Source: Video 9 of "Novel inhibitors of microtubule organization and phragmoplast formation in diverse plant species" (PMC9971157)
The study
The authors screened kinase inhibitors and other bioactive compounds on Arabidopsis zygotes, looking for effects on plant cell division, and followed up chosen compounds by live imaging in tobacco BY-2 cells and other plants. PP2 is one of these compounds; in animals it is known as an inhibitor of Src tyrosine kinase.

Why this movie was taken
It is the long-term test of PP2 in a distantly related plant, the moss Physcomitrium patens. Chloronema filaments express GFP-tubulin (microtubules, green) and histone H2B-mRFP (nuclei and chromosomes, magenta). Left panel: solvent control (0.5% DMSO). Right panel: 10 µM PP2. The moss was incubated with the solution for 30 min before observation. Wide-field fluorescence, 10x lens, one image every 3 min; the printed clock (h:min) runs from 00:00 to 09:57. Scale bar 100 µm.

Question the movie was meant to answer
How do nuclei, microtubules and cell division behave over several hours in moss filaments with PP2 compared with solvent alone, and do they differ?

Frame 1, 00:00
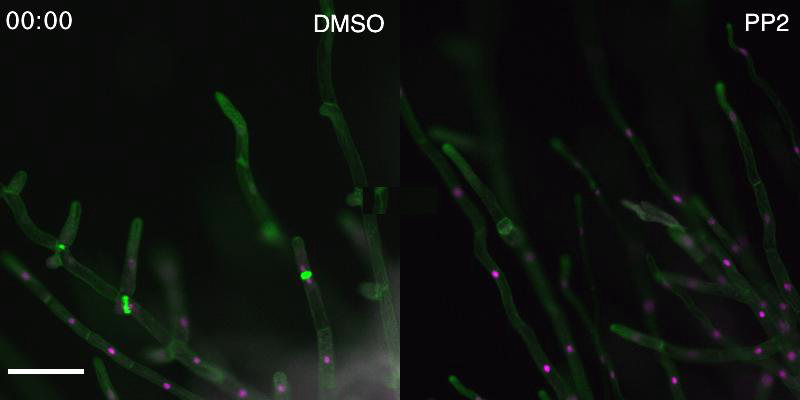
Each moss chloronema is a single file of cells. It lengthens as its apical cell grows at the tip and divides across the filament's axis, while older cells bud out side branches and divide at their bases. In *Physcomitrium*, a dividing cell gathers its interphase microtubules into a spindle that parts the chromosomes. It then builds a phragmoplast, a microtubule array between the daughter nuclei that guides vesicles to the new cell plate. Mitosis and cytokinesis together take about an hour, so ten hours leaves room for many divisions. The test is whether PP2 blocks entry into division, stalls it partway, or leaves it intact; its target in moss cannot be assumed, since plants lack clear Src homologues.

In DMSO, division is already under way. One short filament's apical cell has a dense tubulin band between two H2B masses, as expected of a phragmoplast in cytokinesis. Intense tubulin at two branch bases suggests new side cells being partitioned off there, though their stage is less clear. In PP2, the cells in focus look interphase, with compact single nuclei, dim tubulin and no obvious spindle or phragmoplast. After only 30 minutes of drug, that could be an early effect or simply chance in asynchronous cells.

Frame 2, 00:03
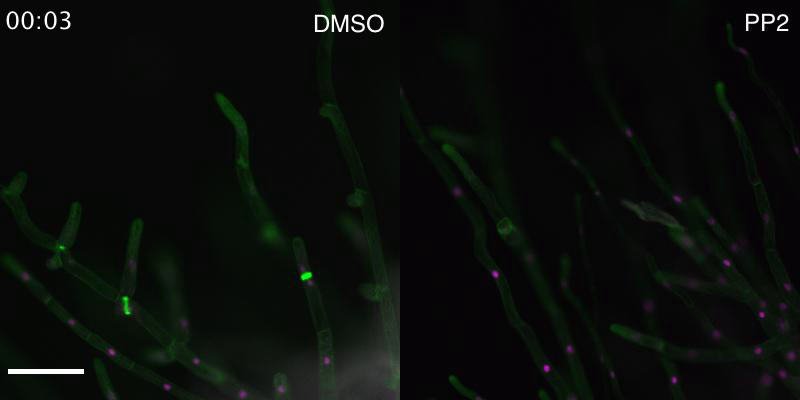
In DMSO, the dividing apical cell is carrying on with cytokinesis. Its tubulin band has become slightly flatter and now nearly spans the filament, while the two H2B masses stay on either side at about the same spacing. Chromosome segregation therefore appears finished, and the phragmoplast is now the active machine. In moss and other plants, its microtubules turn over as vesicles fuse at the midline, with new ones added at the rim and old ones lost behind. The flattening fits that remodelling, though three minutes shows only a small step.

At one branch base, the tubulin persists as a narrow bar, brighter toward its ends. It lies between an H2B mass in a small bulge and another in the parent filament, while the long branch above is outside this division. It is probably a late phragmoplast cutting the bulge off as a new side cell, with microtubules already thinning at its centre.

In PP2, the nuclei stay compact and no spindle or phragmoplast appears. So short an interval cannot separate inhibition from chance.

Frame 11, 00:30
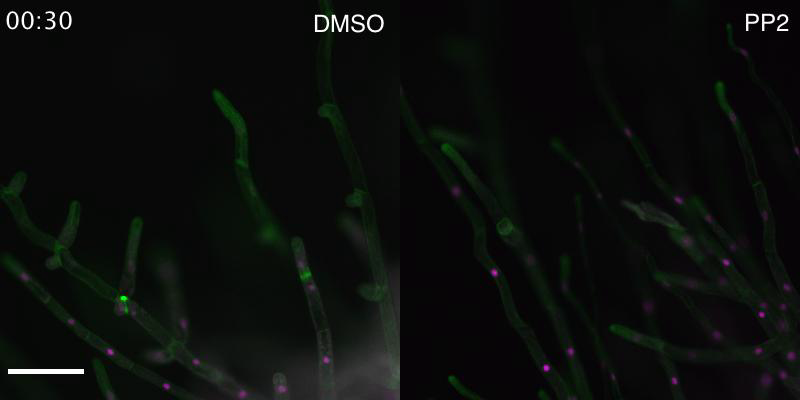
In DMSO, the apical cell is finishing cytokinesis. Its phragmoplast dims steadily, thinning across the middle, and by 00:30 only a weaker, more diffuse tubulin signal remains. The daughter nuclei have meanwhile moved from about 20 to 33 µm apart. Microtubules are probably depolymerising as the plate joins the side walls, freeing tubulin for interphase arrays; wall fusion itself is not visible.

The phragmoplast at the branch base is closing unevenly: tubulin fades along most of the bar but stays intense at one end, suggesting that edge is still completing attachment. One H2B mass lies in the bulge and the other backs away along the parent filament, as daughters of a bulge division should. The small tubulin focus at the other branch base also fades, leaving a thin line between a second bulge and its parent; it was probably the last remnant of a similar division.

In PP2, nuclei stay compact and no cell visibly enters division. Thirty minutes of quiet is still compatible with chance.

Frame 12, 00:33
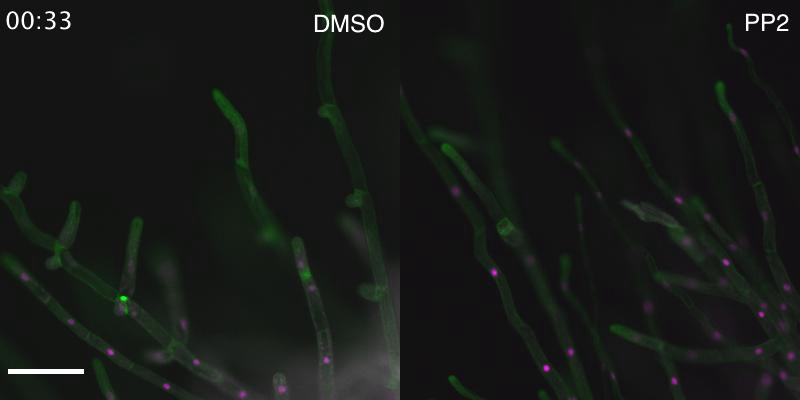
In DMSO, both dividing cells are a step further through the end of cytokinesis, as their phragmoplasts disassemble. In the apical cell, tubulin no longer forms a crisp band across the filament and has shrunk to a softer patch between the daughter nuclei, which continue to drift slowly apart. The whole picture is slightly brighter in this frame, so an overall drop in signal would not explain that loss.

At the branch base, tubulin stays concentrated in a compact focus at one end of the bar, with only a thin tail along the rest of the division plane between the two H2B masses. Microtubules have therefore cleared from most of the plane first and persist at one edge. This fits the polarised phragmoplast expansion described in other plant cells, where one side of the plate attaches before the other, though plate attachment cannot be seen here.

In PP2, nuclei remain compact and no spindle or phragmoplast forms. Three more minutes add little to the comparison.

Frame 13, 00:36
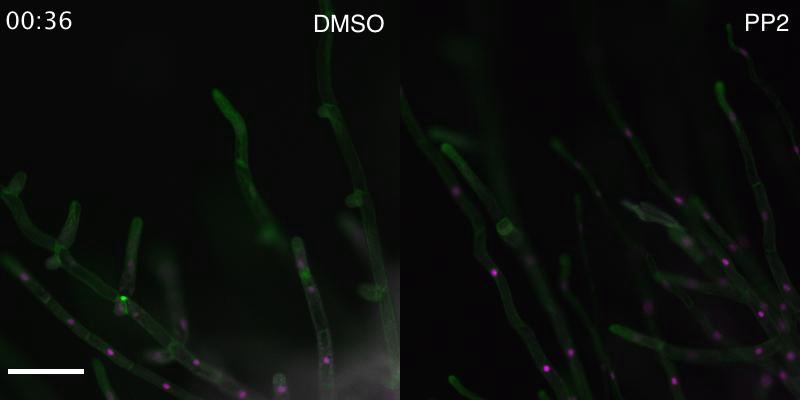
In DMSO, cytokinesis at the branch base is nearly over but not finished. Tubulin stays concentrated at one edge of the division plane, and a thin line of it still runs from that focus between the H2B mass in the bulge and the one in the parent filament. Phragmoplast microtubules are probably being lost unevenly, lasting longest where the plate is still maturing or attaching.

In the apical cell, the soft tubulin patch between the daughter nuclei keeps fading, and the fall remains once the background of the image is allowed for. Phragmoplast disassembly is therefore continuing, and the daughter nuclei sit slightly further apart, about 37 µm, as each withdraws from the division plane.

In PP2, nuclei remain compact and no division figure appears, so the comparison is unchanged.

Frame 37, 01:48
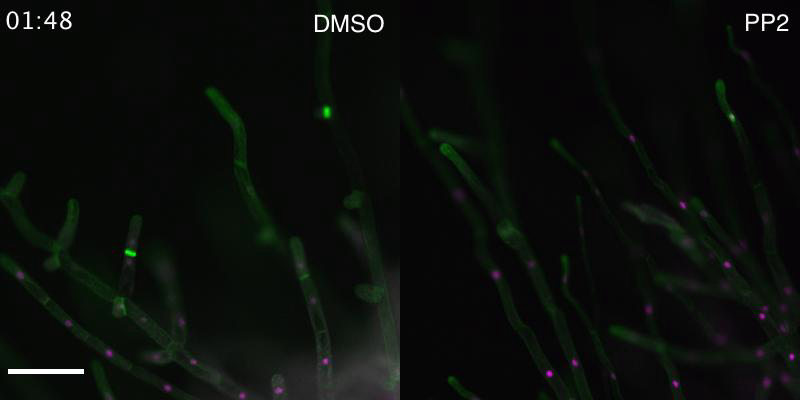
In DMSO, two more cells have gone through division, on a schedule that shows how fast an unhindered cell works. The branch's tip cell gathers tubulin around its nucleus by about 01:00 and into a bright, spindle-like focus by 01:12. H2B lies on both sides by 01:24, and by 01:48 the phragmoplast has flattened into a bar spanning the cell. In the tall filament, tubulin concentrates at a side bulge and becomes a bar along the parent's axis, as expected for cutting off a branch. Tubulin elsewhere in both cells fades, suggesting that interphase microtubules supply the mitotic arrays. The earlier divisions have finished: the branch-base focus is gone, and a thin line marks the probable new cross-wall in the first apical cell.

In PP2, cells also enter division. A blurred, deeper branch tip gathers an intense tubulin focus at 01:00 while the rest of its tubulin dims, and clears it by about 01:39, sooner than the controls clear theirs. A second, sharper apical cell now shows tubulin brightening over its H2B mass, probably an early spindle. PP2 therefore does not block mitotic entry; whether these cells lay down a plate is untested.

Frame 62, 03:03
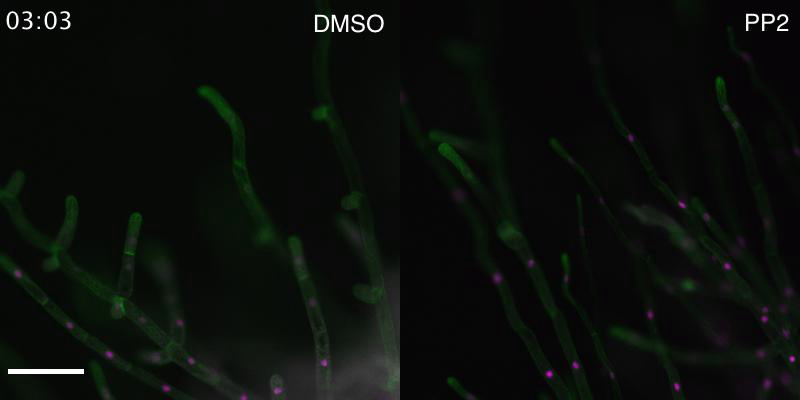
In PP2, the apical cell that had begun mitosis parts its chromosomes but builds a weak phragmoplast. Its spindle lengthens to about 14 µm by 02:00, and from 02:03 two H2B masses sit at opposite ends of the tubulin body. That body rounds up, yet never flattens into a bar: it stays about 10 µm across, dims from 02:12 and is gone by 02:39. In DMSO, the branch's array flattened and widened to almost 18 µm before clearing. Tubulin stayed concentrated for about 35 minutes in the PP2 cell, as in the blurred branch tip before it, against 60 to 70 in the two controls. No transverse line marks a new wall between the daughter nuclei, which drift back toward each other by 03:03. Segregation therefore works under PP2, while cytokinesis looks cut short, though this narrow cell may also need less expansion. A deeper PP2 cell has a bright tubulin focus from 02:51, probably another division.

In DMSO, both cells finish. At the side bulge, the tubulin bar lengthens to about 20 µm and brightens at its ends before fading. In the branch, the bar disperses, tubulin returns to the tip cell, and a thin line persists at the probable new cross-wall. The curved filament's tip also advances.

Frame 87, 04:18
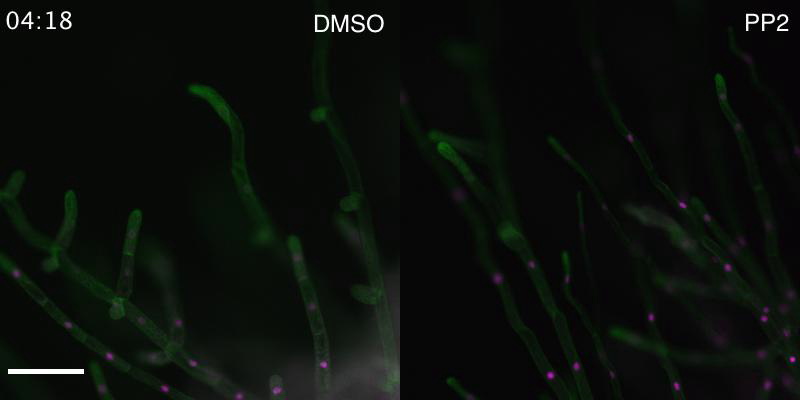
In PP2, another apical cell divides, again with a shortened phragmoplast stage. Tubulin gathers at a focus by 03:15 and forms an intense, axially elongated body by 03:27, probably the spindle. By 03:36 to 03:42 it is rounder, as expected when a phragmoplast replaces the spindle. From 03:48 it breaks up unevenly, brightest at one edge, and is gone by about 04:09, without becoming the long, narrow bar seen in controls. Cytoplasmic tubulin dims while the focus is bright and recovers afterwards, as in DMSO, probably because the mitotic arrays draw on the same pool. H2B is faint here. In the deeper cell, H2B lies on both sides of the tubulin focus by about 03:21, and the focus disperses by about 03:40, confirming a division. Concentrated tubulin lasts about 35 to 45 minutes in all four PP2 divisions so far, against 60 to 70 in the two complete controls.

The first sharp PP2 cell's daughter nuclei separate again to about 43 µm, still with no transverse line between them. PP2 thus seems to spare mitosis and weaken cytokinesis.

In DMSO, no new division appears. The line in the branch persists between its two nuclei, favouring a cross-wall, and the curved filament's tip keeps growing.

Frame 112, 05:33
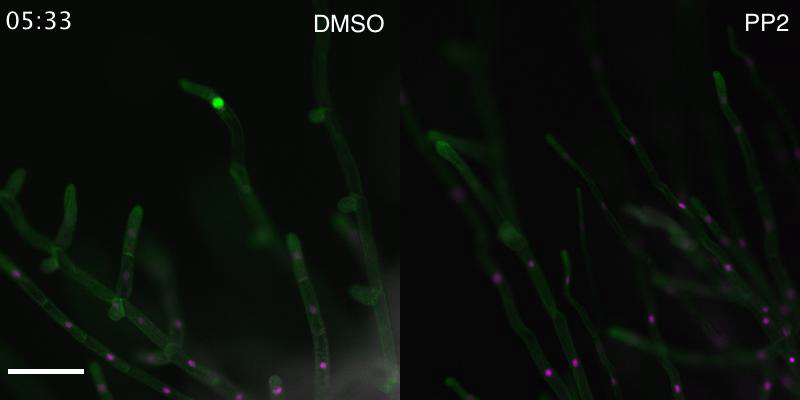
In DMSO, the growing apical cell of the curved filament enters mitosis and reaches what is probably early cytokinesis. Until about 04:54 its tubulin is spread through the cytoplasm and around the nuclear region. By 05:09 it condenses into a bright body elongated along the cell, probably the spindle, which intensifies by 05:21. By 05:33 it is broader and rounder, fitting replacement by a young phragmoplast, though H2B is too faint here to confirm chromosome separation. Tubulin elsewhere in the cell dims as this focus brightens, again suggesting that a shared pool feeds the mitotic arrays. The tip still advances roughly 10 µm over the interval, so extension does not obviously stop for division.

This elongated-to-round change, about 20 minutes after the focus forms, resembles that in the PP2 cells. PP2 therefore seems to leave spindle formation and its conversion to a phragmoplast on time, with any difference coming afterwards.

In PP2, no new division appears. The divided apical cell still holds its two nuclei about 43 µm apart with no transverse tubulin between them, whereas the DMSO branch keeps a sharp line between its daughter nuclei.

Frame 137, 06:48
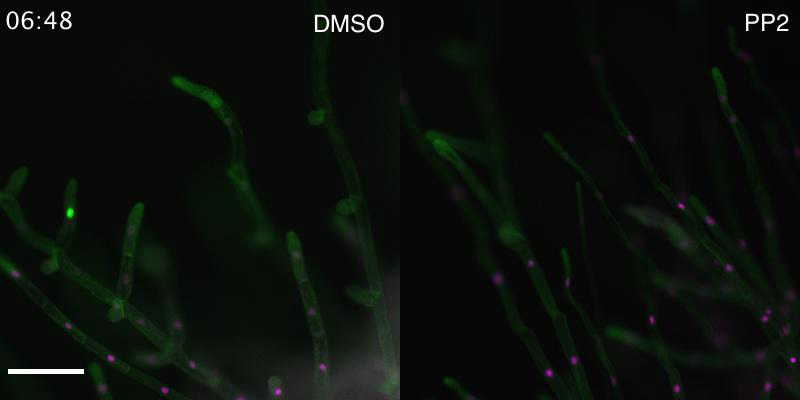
In DMSO, the curved filament's apical cell completes the visible microtubule phase of cytokinesis. Its phragmoplast keeps expanding, opens into a ring from about 05:48, thins by 06:00 and fades by about 06:15. We are probably looking obliquely onto the plate, so the ring shows directly what the side-on bars only implied: microtubules clear from the centre while persisting at the rim, where new membrane is still being added. An H2B mass becomes clear on the basal side and moves away from the plate. Tubulin then refills mainly the tip daughter, which keeps advancing.

A neighbouring branch's tip cell now enters division. Tubulin draws into thin strands around the nuclear region at 06:24, then a compact, intense focus by 06:36 to 06:48 as the rest of the cell dims, probably a spindle.

In PP2, the earlier divided apical cell gives the first functional sign of a failed plate. From about 06:00 its basal daughter nucleus turns back toward the tip, and by 06:48 it has travelled roughly 15 µm to about where the phragmoplast stood. A finished wall should hold it back, and DMSO daughter nuclei only move apart or hold their distance. No new PP2 division is evident.

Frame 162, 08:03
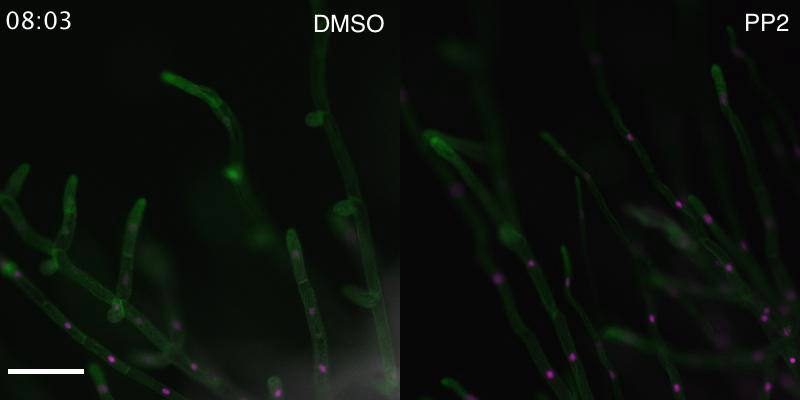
In PP2, the divided apical cell proves to have no effective wall between its daughter nuclei. The basal nucleus continues through the old division plane at roughly 20 µm per hour and meets the apical one at about 07:50 to 08:00, where the two H2B masses become one. In moss, a nucleus moving without restraint from a cell plate is taken as cytokinesis failure (PMC6433463). The cell is therefore binucleate, its nuclei now touching or fused. In the deeper PP2 cell, the basal nucleus also starts back toward the tip after about 07:15. No new PP2 division appears.

In DMSO, several cells divide. The branch tip cell's tubulin body rounds up by about 06:57, flattens into a bar by 07:12, is brightest at its ends by 07:24, and is nearly gone by 07:51. Its daughters stay apart, as do those of earlier DMSO divisions. An apical cell at the field's edge concentrates tubulin over its H2B mass from about 07:00, and by 08:03 the focus weakens with H2B clear on its basal side. A deep, defocused cell lights up as a disc from about 06:51 to 07:45, probably another division. Tubulin also gathers at the junction low on the curved filament from 07:51, perhaps a subapical cell starting a branch division.

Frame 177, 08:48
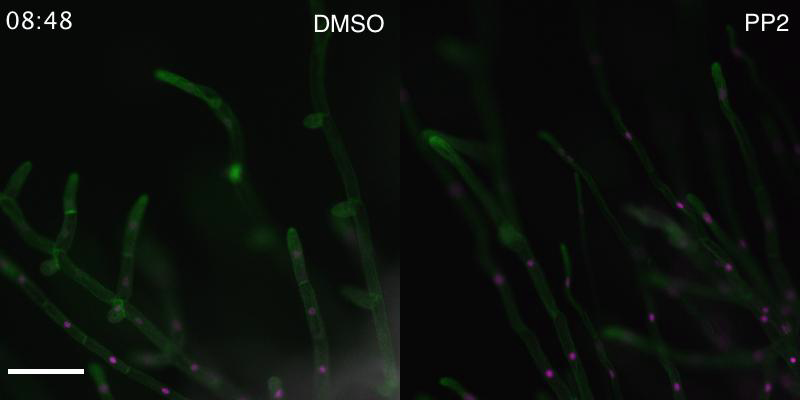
In DMSO, the cell at the junction low on the curved filament is dividing, which supports my tentative reading. Its diffuse tubulin condenses into a compact, intense focus by 08:18 to 08:24, probably a spindle. From about 08:27 H2B lies on its outer flank and the body lengthens along the filament, from about 14 to 20 µm by 08:48. This fits a phragmoplast seen edge-on and expanding, building a plate to cut off a side branch, as at the earlier side bulge.

In the apical cell at the field's edge, tubulin keeps dispersing while the basal H2B mass moves away from the former array and a second, fainter mass shows on the tip side, confirming division there. One branch also gains a sharp transverse tubulin line by 08:18, which persists between two H2B masses and probably marks microtubules at a recent cross-wall.

In PP2, the divided apical cell now carries one bright H2B mass, about twice as intense as either daughter nucleus before, which does not separate again. The deeper cell's basal nucleus crosses its own division plane and reaches the H2B near the tip by about 08:40. It probably failed cytokinesis too, though overlap with another filament's nucleus cannot be excluded. No new division appears.

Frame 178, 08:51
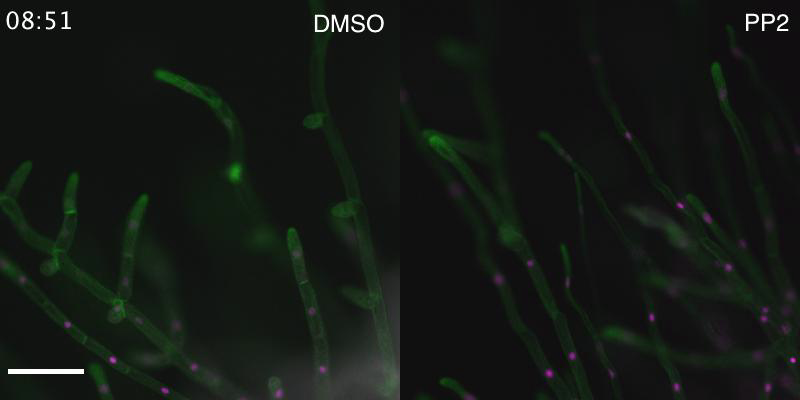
In DMSO, the cell at the junction low on the curved filament is in cytokinesis with its phragmoplast expanding. Its tubulin remains in one thick body along the filament, now about 21 µm long compared with 14 µm when it was round some 25 minutes earlier, so the array is widening along the future wall of the side branch. It has not yet opened at the centre or split into bright ends, but this array is blurred and three minutes without that step is no sign of a stall. The whole DMSO image is slightly lighter, so small brightness differences say nothing about microtubule assembly.

Elsewhere in DMSO, the thin transverse lines between neighbouring nuclei persist, as expected of completed cross-walls.

In PP2, the reunited nuclei of the divided apical cell remain a single H2B mass, and no spindle or phragmoplast appears, leaving the comparison unchanged.

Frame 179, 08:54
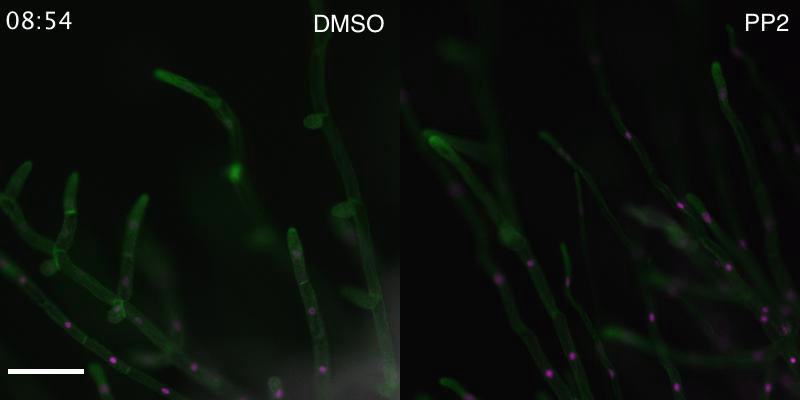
In DMSO, the cell low on the curved filament continues cytokinesis. Its tubulin stays in one body about 21 µm long along the filament, without a visible gap at the centre. The body is dimmer, and although this frame is darker overall, its tubulin has been falling slowly above the background since about 08:30. An expanding array that also dims fits a phragmoplast past its peak, losing microtubules as the plate grows.

The neighbouring filament shows the state cells return to after dividing. The cell below its sharp cross-wall line has H2B in a small ring with a dark centre, in both frames. This is probably an interphase nucleus whose nucleolus excludes most chromatin, rather than condensed chromosomes. The line persists between this nucleus and the tip cell's more diffuse one, so the two remain separate compartments, unlike the divided PP2 apical cell, where two daughter nuclei have come together as one mass.

In PP2, no spindle or phragmoplast appears, so the comparison does not change.

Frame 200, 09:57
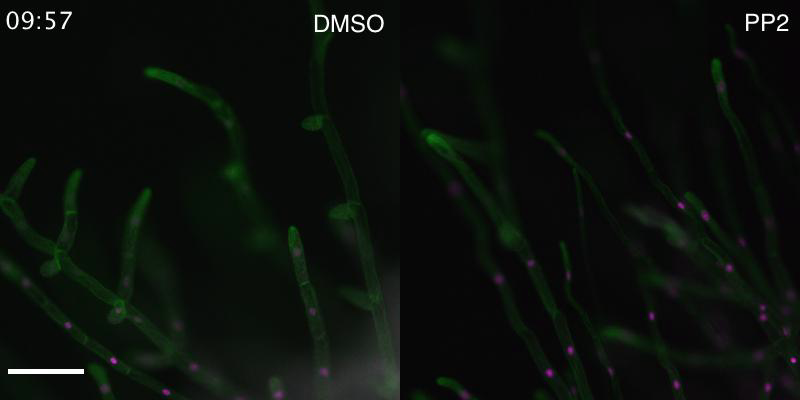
In DMSO, the cell low on the curved filament finishes the visible microtubule phase of cytokinesis. Its tubulin body keeps lengthening to about 25 µm by 09:15 while it dims, and by 09:36 is only a diffuse patch filling the small bulge. A faint H2B mass appears in the parent cell basal to it. This fits a phragmoplast disassembling and its tubulin returning to the daughter that will probably grow as a branch, although no new wall is resolved. The curved filament's tip advances roughly 11 µm. The branch's transverse tubulin line has now outlasted any phragmoplast here, favouring a persistent array at a completed cross-wall.

In PP2, no new division appears. The reunited nuclei of the divided apical cell travel forward as one mass behind its tip, which advances about 4 µm. Over ten hours, four PP2 cells entered mitosis on a normal-looking spindle schedule, all before about 04:10. Their phragmoplasts cleared early, no new transverse line formed in the three that could be examined, and in one, probably two, the daughter nuclei came back together. PP2 at 10 µM thus permits mitosis but disrupts cytokinesis. The later lull could reflect less frequent entry, slower growth or small sample size.

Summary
Moss filaments lengthen by tip growth and apical-cell division, and branch when subapical cells cut off side bulges. Each dividing cell draws tubulin from its cytoplasm into a spindle, then into a phragmoplast. In DMSO the phragmoplast flattens, widens to about 20 µm, clears from the centre and leaves a lasting transverse line between the daughter nuclei where the new wall is resolved. An apical cell and a bulge at a branch base were in cytokinesis at 00:00, with a fading remnant at a second bulge. A branch tip and a side bulge followed at about 01:00 to 02:45, the curved filament's apical cell at 05:09 to 06:15, another branch tip at 06:30 to 07:51, an edge apical cell from about 07:00, a deep cell at 06:51 to 07:45, and the curved filament's lower cell at 08:03 to 09:36. In PP2, four cells divided, at about 01:00 to 01:39, 01:45 to 02:39, 02:50 to 03:40 and 03:12 to 04:09. Their phragmoplasts cleared early. In one apical cell, the basal daughter nucleus turned back at about 06:00, crossed the division plane and met its sister by about 08:00. A deeper cell probably did the same by about 08:40.

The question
They do differ. PP2 at 10 µM does not stop mitosis: tubulin forms a spindle and, where H2B is clear, chromosomes separate. Cytokinesis fails. Concentrated tubulin lasted 33 to 45 minutes in four PP2 cells against 54 to 75 in seven DMSO cells. The clearest PP2 array stayed about 10 µm and round instead of flattening. No transverse line formed in the three PP2 cells that could be examined, although older walls in that panel do show such lines. The reunion of nuclei is the strongest evidence, because DMSO daughters separated to nearly 80 µm and stayed apart; in moss, nuclei moving without restraint from a plate mark cytokinesis failure (PMC6433463). The study's close-up of PP2-treated moss agrees: the phragmoplast fades by about 16 minutes after anaphase onset, without the midzone line of class II Kinesin-12 that the control keeps to 30 minutes. Division frequency remains unresolved: nine or ten in DMSO against four, with one field each. PP2 tips advanced about 15 to 33 µm, against about 7 to 97 µm in DMSO.

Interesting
First, the reunited PP2 nuclei became a single H2B mass about twice as bright as either daughter, which then followed the tip until 09:57. They may have fused or may only be pressed together. I am confident of the reunion, not of fusion; a nuclear-envelope marker and DNA measurement at the next division would tell.

Second, the PP2 phragmoplasts shortened while the spindle stage kept pace. PP2 may block a kinase needed to load or keep Kinesin-12 at the midzone, so that the array falls apart before the plate is built. Confidence is moderate, since PP2 filaments also look narrower and its moss target is unknown. Imaging plate membrane with a dye, and testing Kinesin-12 that cannot be phosphorylated, would test it.

Third, all the PP2 divisions came before about 04:10. Failed cells may re-enter the cycle late, or the drug may slow growth and so delay division. Confidence is low with so few cells; washout, and counts per apical cell in many filaments, would help.

